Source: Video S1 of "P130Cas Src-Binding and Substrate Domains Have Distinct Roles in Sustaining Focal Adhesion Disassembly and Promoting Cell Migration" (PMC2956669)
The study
The authors take mouse embryonic fibroblasts lacking p130Cas (Cas −/−), put back either wild-type p130Cas, versions with mutated signalling domains, or an empty vector, and film cells moving into a scratch wound to test what each domain does in migration, leading-edge movement and focal adhesions (the sites where the cell attaches to the matrix).

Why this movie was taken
It is the example for cells given back wild-type p130Cas. The cell is at the edge of a scratch wound in a confluent monolayer on fibronectin-coated glass. It transiently expresses a low level of mCherry-paxillin, which marks focal adhesions; shown in greyscale, brighter means more signal. Single panel, wide-field fluorescence, 100× objective. 120 frames, one every 60 s, so about 2 h; playback 10 frames per second. Imaging of such cells began on average 2.5 h after wounding. No clock or scale bar is visible in the two frames checked, and the pixel size is not stated.

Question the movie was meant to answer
How do individual focal adhesions change over time in this migrating cell, and how long does each stay visible?

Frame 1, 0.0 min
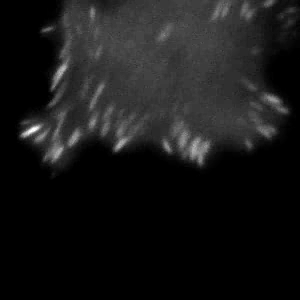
This fibroblast is gripping the fibronectin along its front, facing what is presumably the open wound, through many paxillin-rich focal adhesions. In each one, clustered integrins bind fibronectin outside the cell and connect through proteins such as talin and vinculin to actin bundles inside. Paxillin is a scaffold in that complex, so mCherry-paxillin reports where adhesions are assembled, while the dimmer haze is probably mostly unbound paxillin in the cytoplasm.

In migrating fibroblasts generally, actin polymerization pushes the edge out, small adhesions form beneath it, and some mature under myosin tension while others disassemble. p130Cas is phosphorylated by FAK–Src at adhesions and recruits Crk, favouring Rac activation and, in other work, faster adhesion turnover. Here wild-type p130Cas has been restored, so the movie asks how long individual adhesions last.

The cell is already spread and polarized. Its brightest adhesions cluster at the protruding corners and a central lobe, with concave margin between them, as expected where anchored points resist contraction. Most are elongated and point roughly toward the nearby edge, suggesting mature, actin-coupled adhesions under tension. Fainter streaks behind them may be older adhesions losing paxillin, or simply weaker ones; one frame cannot tell, nor show whether the edge is advancing.

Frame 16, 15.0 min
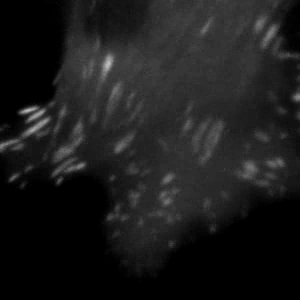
The fibroblast has switched from holding its front to pushing it forward. The edge barely moved for about 5 min, then two lobes emerged by 8–10 min, merged, and extended into the cell-free space. This is probably Arp2/3-driven actin assembly downstream of Rac, though neither is labelled here.

Small paxillin clusters appeared within the new protrusion from about 8–10 min. They formed beyond the old adhesions rather than by those moving forward, and some have already enlarged, while the outermost tip still has few.

The central cluster, once at the edge, now lies well behind it. Its outer end stayed put as it lengthened inward, probably under actomyosin pull, until about 10–12 min. By 15 min it had lost roughly a third of its contrast but was still distinct. Other adhesions remain bright, so bleaching alone is unlikely and disassembly has probably begun.

Being behind the front does not guarantee loss: one inner adhesion near the left flank brightened and shifted inward, so the fainter streaks were not all dying. The dark zone entering from the rear is probably the nucleus advancing.

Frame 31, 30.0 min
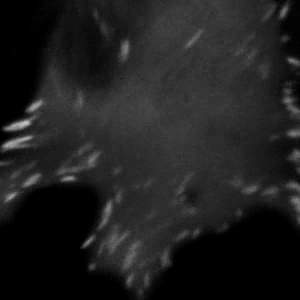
The fibroblast is replacing its old grip with one on the new ground. By 18 min small adhesions had filled the tip, which then advanced little. By 30 min the tip and its left flank carry fewer, longer adhesions pointing outward, as expected where actomyosin tension selects and matures some nascent contacts. About two-thirds of the small clusters that formed as the lobe emerged have gone from its interior, suggesting lifetimes of up to about 20 min.

Behind them, most left-side streaks disassembled. The central cluster was still visible at 18 min, then disappeared by about 22–25 min. A transient diffuse glow that moved across the base of the lobe from about 17 to 27 min, probably out of focus, makes that timing approximate.

Two inner adhesions slid rearward as the dark, probably nuclear, zone advanced over them. The first, bright at 15 min, dimmed; its neighbour brightened and is now the prominent one there. This sliding suggests weakened attachment to fibronectin while actomyosin still pulls. Bright adhesions persisting at the left corner argue that the loss is local turnover, not bleaching.

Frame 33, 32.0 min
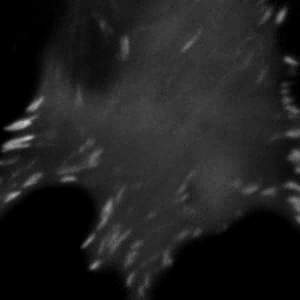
The fibroblast's tip has reached the edge of the view, so whether it is still gaining ground cannot be judged, but its adhesions are still being sorted. At the tip's left corner, a small contact brightened and elongated over these 2 min, and paxillin also built up at the very front, as expected where nascent contacts couple to actin and are reinforced. Just behind, one of the longer adhesions dimmed and separated into an inner and an outer piece. It is probably losing paxillin unevenly along its length, so maturing did not guarantee a long life. Faint remnants deeper in the lobe also dropped to near background, continuing the interior clearance.

Both sides of the cell are being drawn in. Along the right flank, several adhesions shifted slightly inward while keeping their shape, and a small one at the margin vanished. The strong left-corner adhesions moved inward too, only a little less, so they are not holding much better. Inner contacts near the dark zone slid rearward about twice as far. Actomyosin is probably pulling on all of them as their grip slips. The diffuse glow near the right side of the lobe is probably out of focus and not new adhesion.

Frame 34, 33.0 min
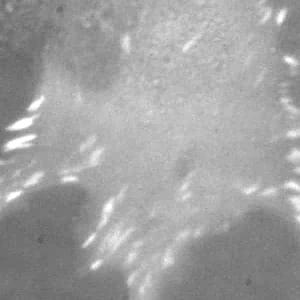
The fibroblast's adhesion pattern is essentially unchanged over this minute, so its grip is holding, but its edge has probably begun to spread sideways. Signal rose abruptly in the cell-free space as well as across the cell, with new granular texture in the cell body, so this is an illumination or exposure change, probably stray light, and not paxillin recruitment. Brightness cannot be compared with the previous frame. Both flanks of the tip look wider, with signal above the local background beyond the margins seen at 32 min. This is probably a thin, paxillin-poor protrusion, although the raised background also makes thin, dim cytoplasm easier to see.

Position and shape of the adhesions remain usable. The left-corner and tip adhesions keep their outlines and orientation, with shifts too small to call sliding. The prominent inner adhesion beside the dark, probably nuclear, zone sits slightly further rearward and looks shorter at its front end, consistent with the slippage described earlier, though one minute is weak evidence. Its fainter neighbour is no longer distinct, but the raised background could be hiding it, so its loss should not be counted as disassembly yet.

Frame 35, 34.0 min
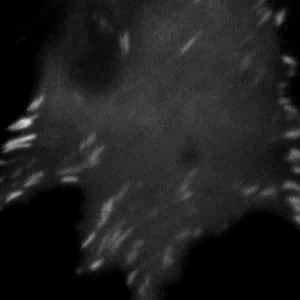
The fibroblast is spreading sideways while its adhesions stay nearly in place. The stray light has gone and the cell-free space is dark again, so the brightness drop everywhere is not paxillin loss. The fuller margins on both flanks of the tip remain at the contrast of 32 min, reaching about one adhesion length beyond the edge seen then, so they are real protrusion. The new rim is thin and nearly free of adhesions, as expected when actin assembly carries the membrane ahead of paxillin recruitment. The left-corner adhesions kept their positions and angles, while those on the right flank crept slightly inward.

The inner adhesion beside the dark, probably nuclear, zone is as long as before, so its apparent shortening at 33 min was a contrast effect. A faint patch further rearward is probably its neighbour, which would mean that one was hidden and not yet disassembled.

Behind the tip, the hazy cluster resolves into several parallel streaks, suggesting separate adhesions aligned with actin bundles. A tiny paxillin spot lies just outside the tip's left-corner adhesion, and a fainter one at the spreading left margin. Both could be nascent contacts, but they need to persist before counting as new.

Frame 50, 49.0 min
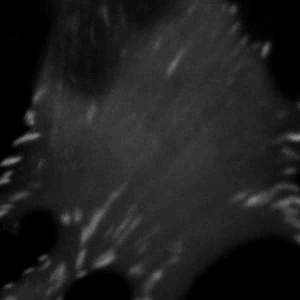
The fibroblast keeps protruding sideways, now mainly from the tip's left corner. The tiny paxillin spot there at 34 min was a real nascent contact: it persisted and elongated, while a side lobe spread past it from about 36 min and acquired its own small adhesions by 42 min. The cell also continued to fill both concave margins. On the left, the faint margin speck brightened into a contact, and a second appeared beside it by about 38 min; this pair now lies behind the edge. The older adhesion lining that margin faded by about 44 min, as did most of the cluster inside it. A surviving piece slid rearward toward the dark, probably nuclear, zone.

The two pieces along the lobe's left flank joined into one long adhesion by about 40 min, its outer end nearly fixed, probably growing inward along a tensed actin bundle.

Farther back, the right margin retracted: several small adhesions vanished, while a bright edge contact and an inner streak slid steadily forward. Actomyosin is probably hauling that side in. The left-corner adhesions have dimmed and some shifted inward, so their firm hold was temporary.

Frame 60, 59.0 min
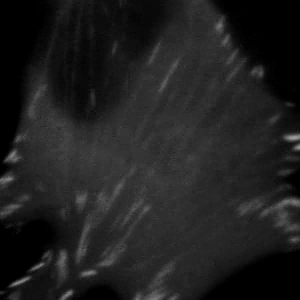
The fibroblast is moving its body forward while renewing its front grip. The dark, probably nuclear, zone advanced over the inner contact seen earlier in front of it, speeding up toward the end; that contact slid slightly rearward but survived. At the front, the concave margins on both sides of the tip filled in further. Side-lobe spots lengthened into sharp streaks, and a small spot by the notch became a bright adhesion, consistent with tension-dependent maturation.

Just behind, older grip is failing. Of the pair at the former left margin, the later one to appear has lost about two-thirds of its peak contrast yet is still faintly visible, some 21 min after it formed, while the other slid inward. The long flank adhesion dimmed and broke up from about 56 min, while its outer neighbour lengthened inward, so it lasted as a single unit for about 15 min. Several left-corner contacts shrank.

The right margin kept retracting as edge contacts and inner streaks slid forward without vanishing. Actomyosin is probably dragging them faster than they disassemble, although a new contact strengthened farther forward on that flank.

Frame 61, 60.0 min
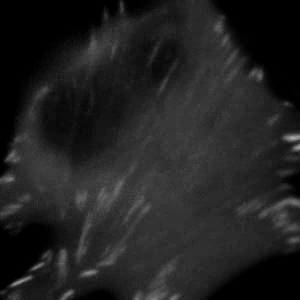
The fibroblast has abruptly let go at its rear, and its body has recoiled toward the front. Within this one minute the trailing left margin collapsed inward, leaving substrate that lay under the cell empty. The dark, probably nuclear, zone surged forward much faster than its earlier creep, with brighter, probably thickened, cytoplasm bunched behind it. Rear adhesions or their cytoskeletal links, outside the view, probably failed under actomyosin tension, so the stretched tail sprang back. That speed fits elastic recoil better than gradual disassembly.

Adhesions at the front and both flanks hardly moved, so this is not a stage shift, and the front held as the body was pulled in. Several inner contacts also stayed put while the dark zone spread sideways around them. Two thin streaks now project beyond the new rear margin, probably contacts still tethered by retraction fibres. The contact overrun earlier is much dimmer, but it may be disassembling or merely obscured by the shifting body.

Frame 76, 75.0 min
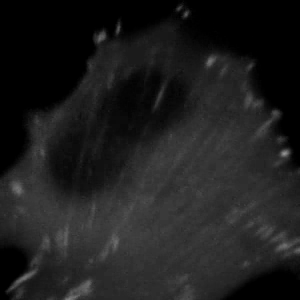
The fibroblast is bringing its rear forward in steps while dismantling the front grip its body is about to pass over. After the recoil, the dark zone, probably nuclear, crept forward at first. It first resolved into two lobes, perhaps a dented nucleus or two nuclei, then drew into one elongated shape. The right rear margin caved in from about 70 min and the left between 72 and 75 min, leaving concave edges strung between surviving contacts, as expected where tension overcomes some anchors before others.

The cluster behind the tip shortened and faded by about 72 min as the dark zone reached it. Most left-corner contacts disappeared; one rounded up and slid inward while the concave front beside it filled in. Right-front contacts re-formed as a parallel row, and one outer tip adhesion barely moved, so lifetimes vary widely.

The two rear streaks slid forward, one becoming a bright blob, so they are dragged contacts more than fixed tethers. Two spots left beyond the upper rear edge are probably still joined by thin retraction fibres.

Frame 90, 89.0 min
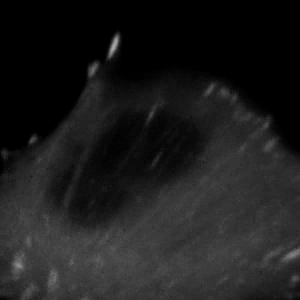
The fibroblast is translocating steadily, drawing in its rear and spreading forward together. The rear margin and the dark, probably nuclear, zone advanced without another recoil, while both front notches filled by about 82–84 min.

At the rear, the thin streak brightened and lengthened as the cell edge withdrew past it. It slid less than half as far as the neighbouring blob, so it now resists more than it drags. Paxillin is probably accumulating there under rising tension, with a retraction fibre as the likely link. The two isolated rear spots had gone by 80 min.

At the front, loss often followed a sequence: the left-corner contact that had rounded up faded by about 82 min, and a tip adhesion that had already been sliding inward rounded up and was nearly gone by about 88 min. The outer streak beside it, which had barely moved, instead shortened into a bright cluster that persists. Most of the right-front row also dimmed, leaving a strong streak.

A new paxillin streak became distinct at about 78 min at the margin of the dark zone, which then covered it as it drifted forward, so adhesion assembly may not be confined to the front, unless a masked contact simply became visible.

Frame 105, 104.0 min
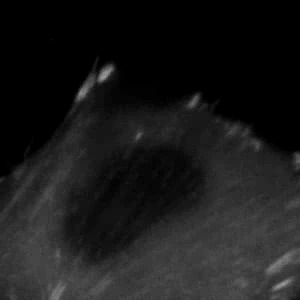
The fibroblast keeps hauling its rear in, and its trailing anchors have changed roles. The rear streak slid steadily forward, becoming shorter and thicker, and closed in on its neighbour; its resistance, noted earlier, was temporary. The former blob slid less and stretched into a wedge with a thin tail, probably a tensed contact on a retraction fibre. Fine fibres also trail from both rear flanks. On the right, small contacts moved inward with the margin; on the left, two edge contacts faded.

The dark, probably nuclear, zone advanced and smoothed into one oval, consistent with a deformed nucleus rounding out. It passed over an inner adhesion, which emerged behind it as a compact spot after drifting forward, while another contact beneath it faded by about 96 min. Nuclear passage therefore does not itself remove adhesions.

Ahead, much of the left-front cluster faded from about 96 min as streaks brightened nearer the front. Right-front adhesions lengthened or sharpened, suggesting grip is still being renewed there under tension.

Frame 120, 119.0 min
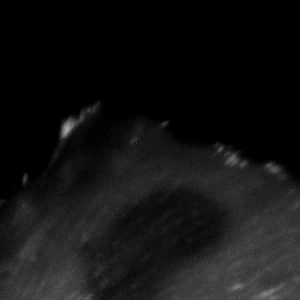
The fibroblast keeps hauling its rear forward without another recoil, and its trailing anchors are yielding by sliding and shrinking. The wedge lost its thin tail by about 112 min, then rounded into a bright blob sliding forward, so its firmer hold was also temporary. Its neighbour aligned behind it in a chain, then thinned and became beaded, probably losing paxillin unevenly as it was dragged. The rear-edge contact farther right slid forward and shrank markedly by 116–119 min.

The compact inner spot barely moved while the rear margin approached it, as expected if it is still anchored to fibronectin, even as it dimmed. Contacts on the right margin moved inward and gathered into bright clusters. Strained adhesions may still be recruiting paxillin there, but neighbours crowding together as the edge withdraws would look similar.

The dark, probably nuclear, zone advanced steadily. The left-front streak faded as it neared, while a right-front adhesion became joined to a small contact at its inner end by about 112 min, then its outer part faded. At the movie's end, neighbouring contacts still meet different fates, so position alone does not set adhesion lifetime; local grip and load are plausible reasons, but nothing here reports force.

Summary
The fibroblast moves by building adhesions under new protrusion, pulling against them with what is probably actomyosin, and releasing or dragging older ones. It began with a broad front held by elongated paxillin-rich adhesions. From about 8–10 min a lobe pushed out and small clusters formed beneath it. By 30 min some had lengthened while about two-thirds had gone, as had the original central cluster (about 22–25 min). From about 33 min a thin, paxillin-poor rim spread from both flanks of the tip, and a side lobe from about 36 min repeated the cycle.

At 60 min the rear abruptly recoiled while front contacts hardly moved, and the dark, probably nuclear, zone surged forward roughly ten times faster than before. From about 70 min the rear came in more gradually, its contacts sliding, thinning or rounding. By 119 min the body had moved so far that much of the front lay outside the view. Rac, Src–FAK signalling and myosin were not imaged, so their roles are inferred from other work. Cells lacking p130Cas are needed to show what the protein contributes.

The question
Partly answered. Individual adhesions appeared beneath protrusions, then faded early or elongated, and later shortened, split, slid or disappeared. Tracked clusters born with the first lobe lasted a median of about 15 min (middle half 10–22 min), and one contact at the lobe's left margin about 22 min (38–60 min). Others lasted longer: the central cluster was present at 0 min and persisted until about 22–25 min, one tip adhesion was followed from 49 to about 88 min, and one inner streak can be followed, sliding forward, from 0 to 119 min, at least 2 h. No single lifetime describes this cell. Over the whole movie, brighter adhesions had a median tracked visibility of about 16–19 min. In the single 15F/mPR mutant cell of the companion movie it was about 19–25 min, with a longer slow tail (three-quarters lost by 45–57 min against 25–31 min here), but one cell each is not a test. Broken tracks, merging, the stray light at 33 min, diffuse glow, contacts leaving view and possible bleaching limit precision.

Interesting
1. The rear collapsed within one minute at 60 min while the front held. This could be elastic recoil after rear anchors failed. The event is clear, the cause moderately likely. Image actin and myosin light chain with a wider field, and test ROCK inhibition or laser cutting of the tail.

2. One paxillin streak survived the whole movie, including passage of the dark zone over it, and another appeared at that zone's margin at about 78 min. Adhesions under the nucleus might bear load or help position it. I am confident of the persistence, less of the zone's identity or of new assembly. Use a nuclear marker with TIRF, then disrupt LINC complexes, which join nucleus to cytoskeleton.

3. Trailing contacts slid, and some became brighter or rounder, such as the rear blob and right-margin clusters at 119 min. This could be tension-driven reinforcement, or merging and crowding as the edge withdraws. I am confident of sliding, unsure of recruitment. Combine traction microscopy with paxillin FRAP, vinculin tension sensors and a membrane marker.

